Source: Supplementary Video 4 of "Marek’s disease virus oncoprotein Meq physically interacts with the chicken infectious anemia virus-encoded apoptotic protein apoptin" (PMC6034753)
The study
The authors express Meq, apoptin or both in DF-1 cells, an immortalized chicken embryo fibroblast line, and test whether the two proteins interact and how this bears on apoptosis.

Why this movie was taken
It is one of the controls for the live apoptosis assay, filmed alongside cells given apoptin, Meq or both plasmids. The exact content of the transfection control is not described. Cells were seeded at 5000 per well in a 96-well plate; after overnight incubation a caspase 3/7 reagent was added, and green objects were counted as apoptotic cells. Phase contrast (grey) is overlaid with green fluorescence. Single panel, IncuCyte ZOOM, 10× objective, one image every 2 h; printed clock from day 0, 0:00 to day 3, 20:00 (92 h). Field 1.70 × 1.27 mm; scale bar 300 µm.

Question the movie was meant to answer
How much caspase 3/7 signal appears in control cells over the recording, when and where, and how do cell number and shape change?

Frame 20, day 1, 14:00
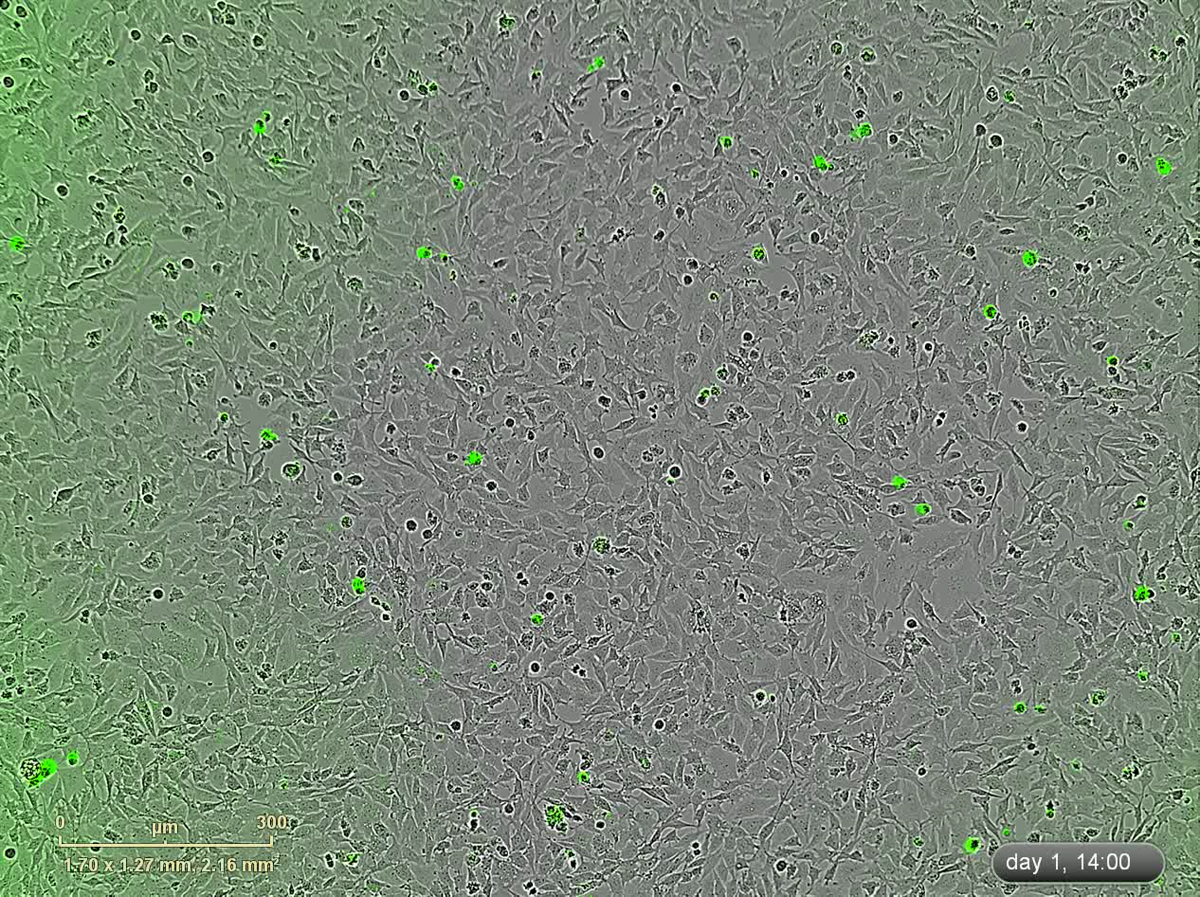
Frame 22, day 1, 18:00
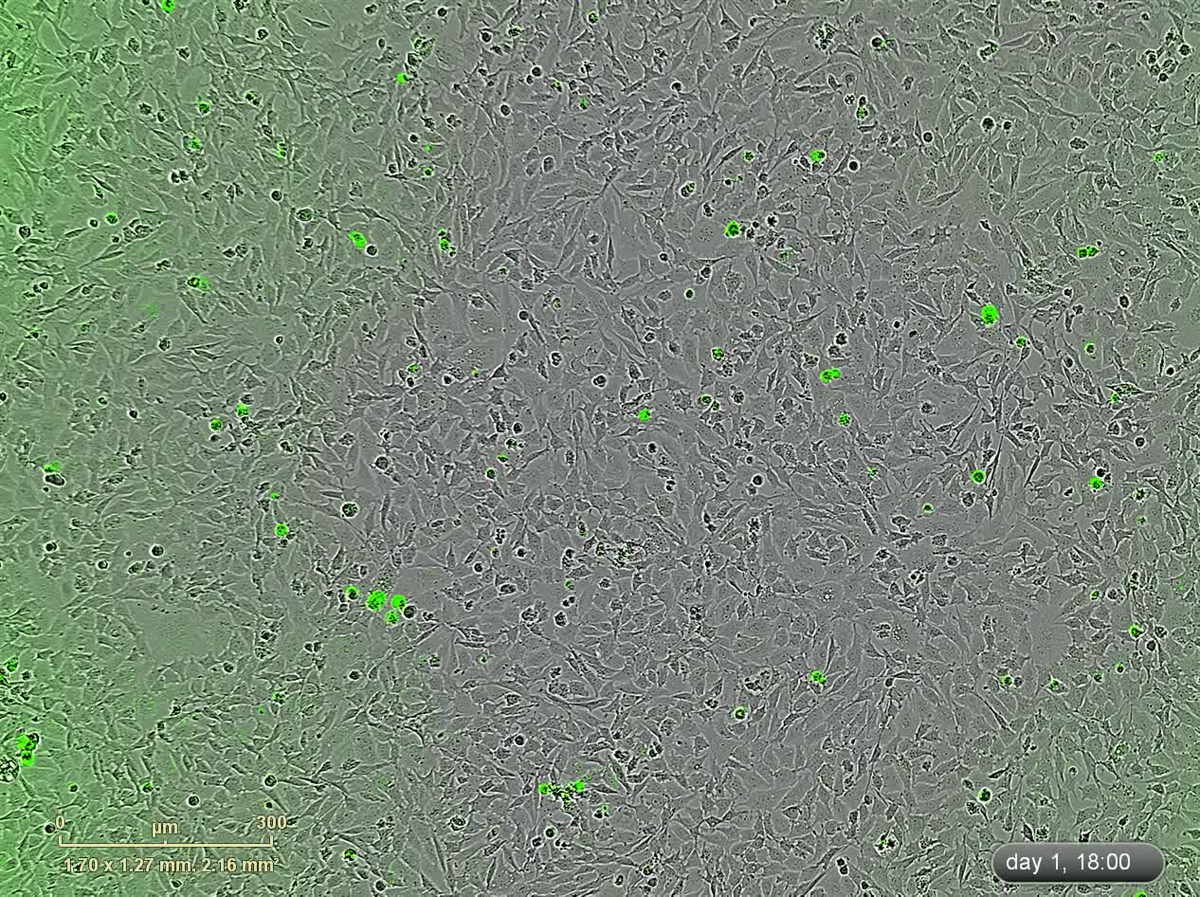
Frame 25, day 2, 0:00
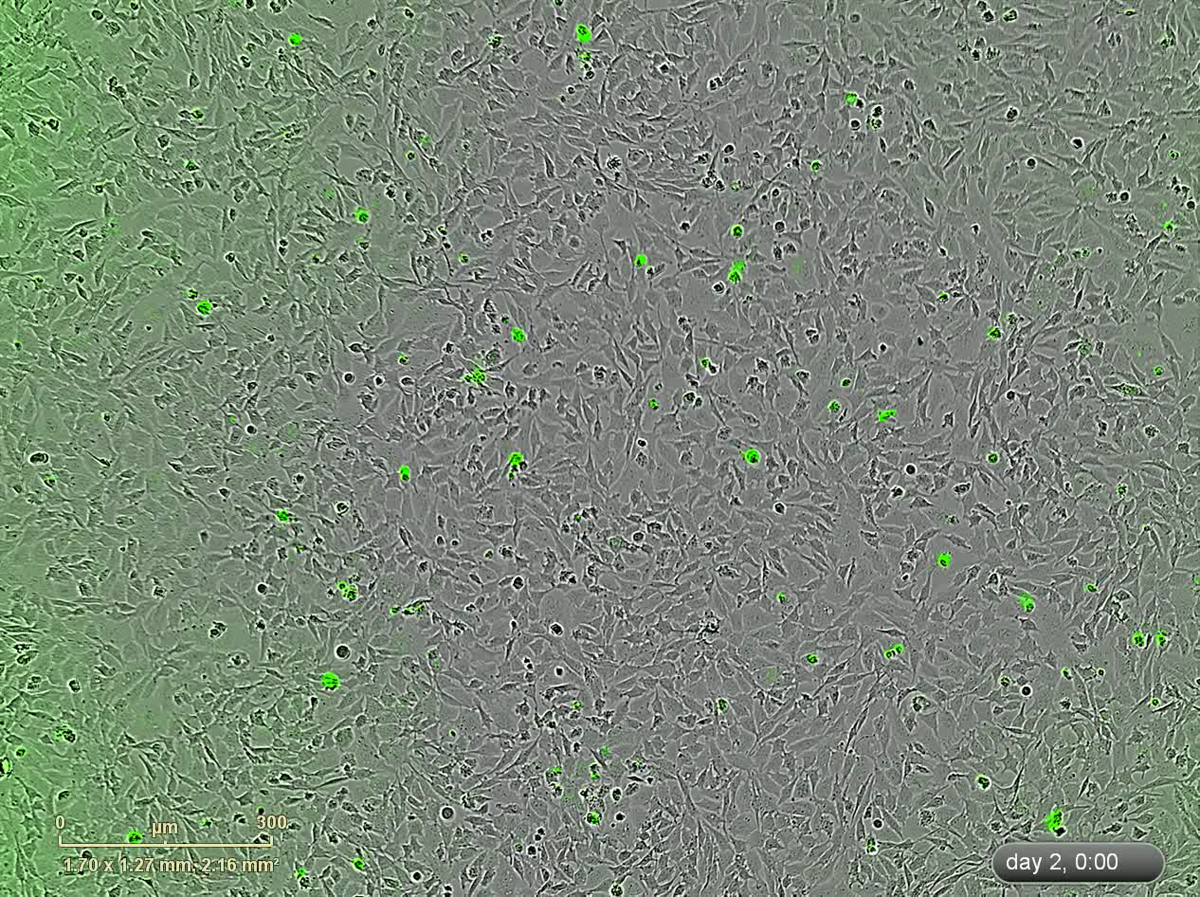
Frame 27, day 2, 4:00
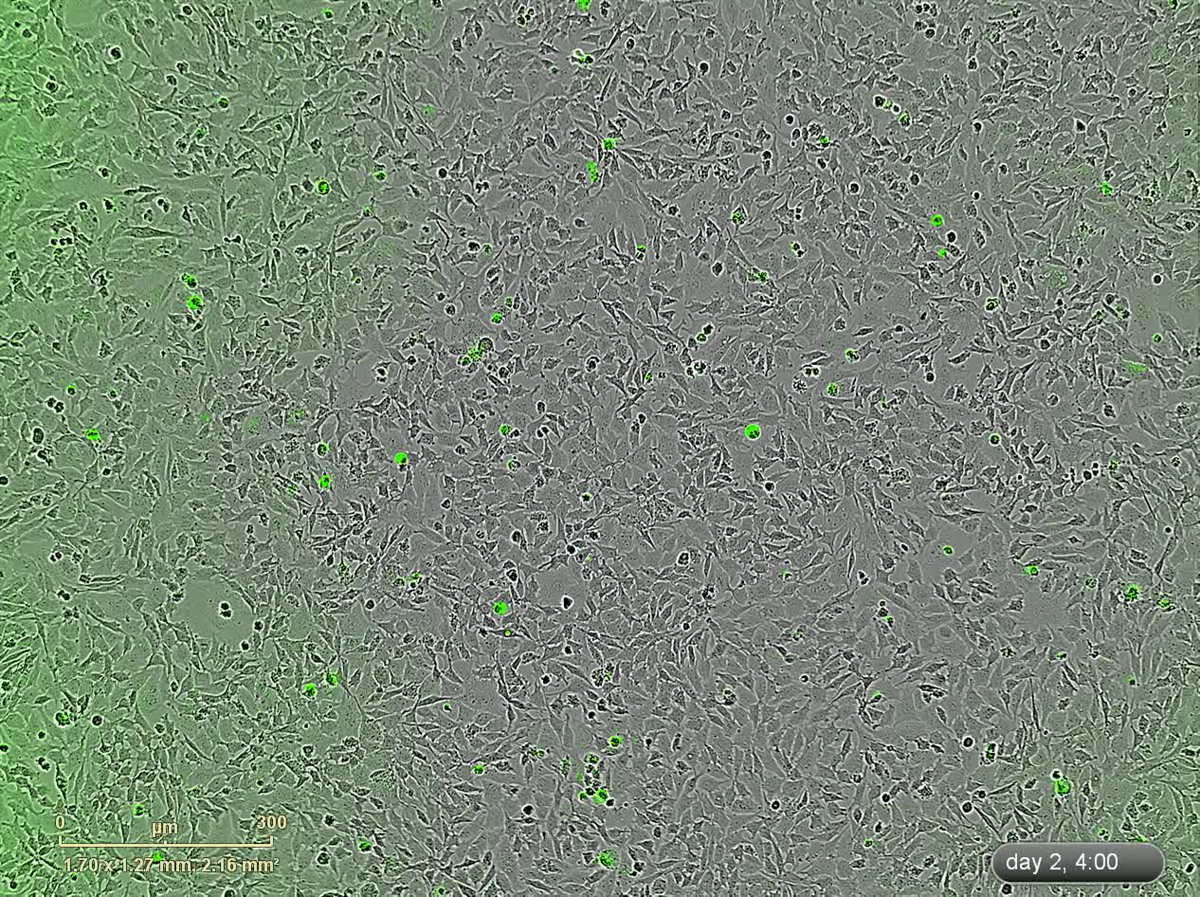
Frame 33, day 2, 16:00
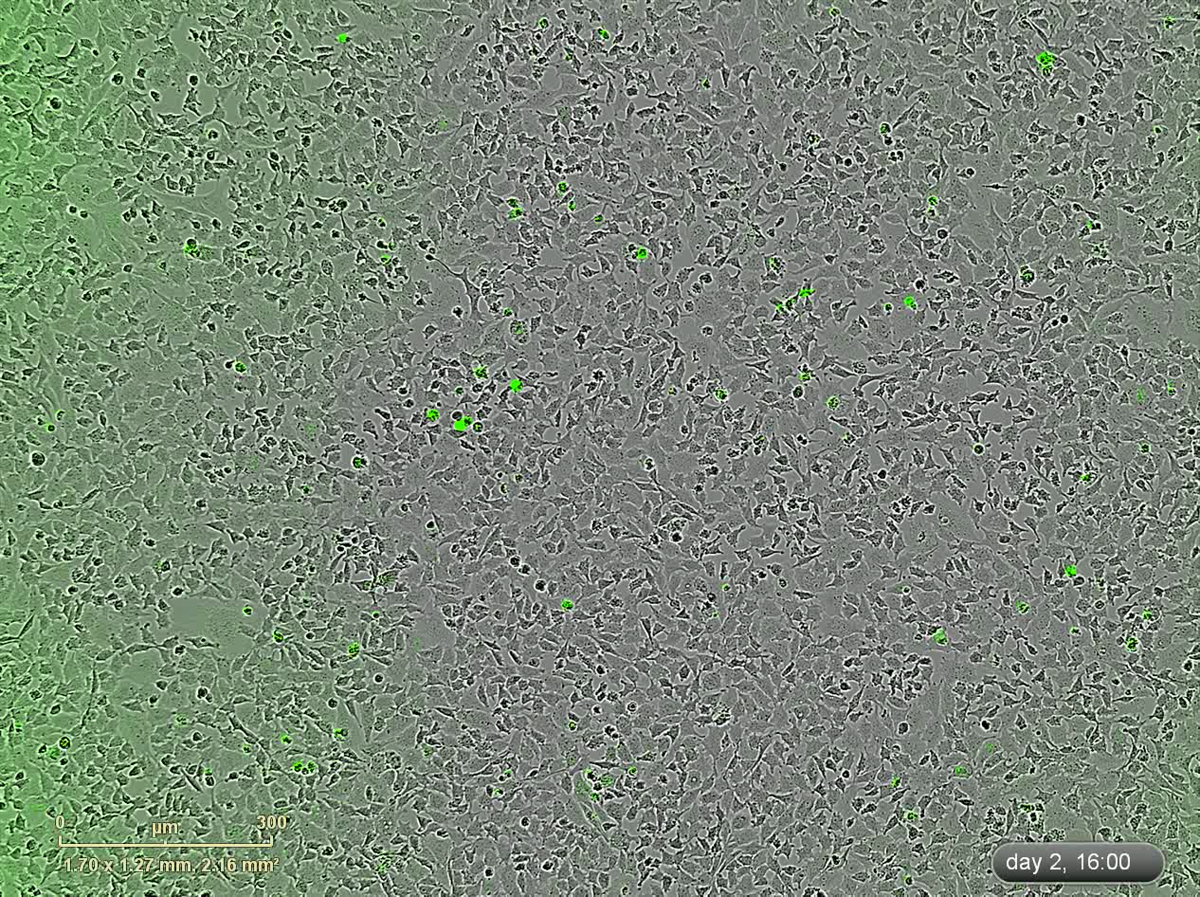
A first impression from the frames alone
A very large, thin cell whose granular centre becomes a sharply bounded disc. Seen: a smooth area more than 100 µm wide stays free of overlying fibroblasts through day 2. Faint granular texture is visible there on day 1. From about day 2, 22:00 a granular disc about 60 µm across appears, and by the last frames it has a distinct ring-like edge. Inference: this is probably one giant polyploid or senescent cell whose organelles gather around the nucleus, or a fused multinucleate cell. The progressive sharpening of the disc is not explained by the background. It could be slow retraction of a thin margin or vacuole accumulation.

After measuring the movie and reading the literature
One giant flat cell tightens into a disc
In a control culture of chicken fibroblasts, one unusually large, thin object, most likely a single giant cell, stays in the crowd without a cell-death signal while its faint granular centre, about 60 µm across, slowly becomes a sharply edged disc with small pale bodies round its rim.

What cannot be tested comes first: with no DNA, membrane or lysosome stain, ploidy, nuclei and senescence stay open. This is one cell in one field.

Most DF-1 fibroblasts in this control well are small and crowd together over four days. In the lower left lies a clear, thin area about 90-100 µm in equivalent diameter with a faint granular centre. It is real. The centre keeps its place from frame 30 to 47 apart from stage jumps, and measures 60-70 µm across once contrast allows, from frame 36.

The change is real too. Texture inside the disc rises from 11.0 to 30.5, while ordinary neighbours go from 34.5 to 40.9. Image sharpness round the disc falls over the same hours, so better focus is not the cause. Most of the rise falls between frames 35 and 40. From frame 41 an outline appears just outside the disc, and late frames show pale bodies and blebs at the rim. No caspase 3/7 signal appears in it, though apoptotic cells in the same frames show it.

The first reader's details need correcting. Cells do cross or sit on the area. The object is probably older than frame 19, since a large granular cell lies there from about frame 9.

The simplest reading is one giant flat fibroblast, probably polyploid or multinucleate, whose centre thickens or vacuolates. Why is uncertain. The whole layer contracts at the same time, which may contribute. But the disc does not shrink, the clear zone shrinks only a little and has nearly the grey of bare plastic, and the other giant cell measured in this field loses central texture instead. Retraction of a thin margin, the first reader's suggestion, is therefore untested. Late fusion is not seen, but images are two hours apart.

Giant flat cells occur elsewhere in this movie and in two of five others; by eye none forms such a disc. My automatic search was not specific enough to prove absence.

The source paper does not mention it in the passages, figure and supplement read; a pale patch at 60 h in Figure 4B matches the smooth area. Nearest in print is PMC10614354: giant polyploid NIH/3T3-derived fibroblasts that turn granular, vacuolate and detach without ordinary apoptosis. What is left is a chicken cell, a time course and a rounder disc: a new example of a familiar kind, of modest interest.

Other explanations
1. VACUOLAR or autophagic degeneration before detachment, as in PMC10614354 Fig 10-11: granularity and rim bodies fit, and it needs no field-wide cause; against, no detachment by 92 h and no network-like end form. About 40%, overlaps with the best explanation.
2. SYNCYTIUM by late fusion: no merging cells seen and a large cell already there in frames 9-22, but 2 h sampling could miss it. About 15%. Older fusion against failed division cannot be separated.
3. SENESCENT giant cell: shape fits (PMC9332840); no marker; untestable here.
4. APOPTOSIS: no caspase 3/7 signal. Under 5%.
5. FOCUS, compression or display: neighbourhood sharpness falls while disc texture rises, and form changes too. About 3%. Frame-to-frame focus does add scatter (detrended correlation with sharpness 0.39, p = 0.13).
6. DEBRIS, or several ordinary cells: one continuous round body with changing outline and no internal borders at this resolution. About 10%.

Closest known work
PMC10614354 (opened), the nearest: NIH/3T3-derived fibroblast cultures hold spontaneous and PEG-induced polyploid giant cells that become granular in phase contrast, vacuolate, lose cytoplasm, retract and detach without canonical apoptosis. Same: fibroblast giant cells, granularity, no apoptosis signal. Differs: mouse cells, still images, DNA measured, neuron-like end form. Left as new: only the cell line (chicken DF-1), the time course in one cell and the round, sharply bounded disc.
PMC6199859 (opened): staurosporine makes flat giant polyploid A549 cells, mean 230 µm; drug-induced, no disc.
PMC9332840 (opened): review; senescent cells flat, enlarged, often multinucleate with vacuoles and lysosomes.
PMC3258366 (abstract only): DF-1 expression profile. Searches for DF-1 giant cells returned no such report.

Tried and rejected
Registration with the printed overlay locked to zero shift and was discarded; without it the correlation is weak (0.02-0.22) and unreliable before about frame 22. Automatic re-centring was wrong in frame 27, where a rounded cell sat on the area. Disc search across movies found the known disc first in frames 40 and 42 but not in 36, 38 or 45 and was swamped by ordinary cells elsewhere. Rim-body counts use a loose threshold and are not nuclei. The smooth lower-left patch in s006 was a gap among ordinary cells. Went against my first reading: the disc does not shrink, the clear zone barely shrinks and looks like plastic, and the other giant cell loses texture; retraction as the mechanism was therefore dropped to untested.

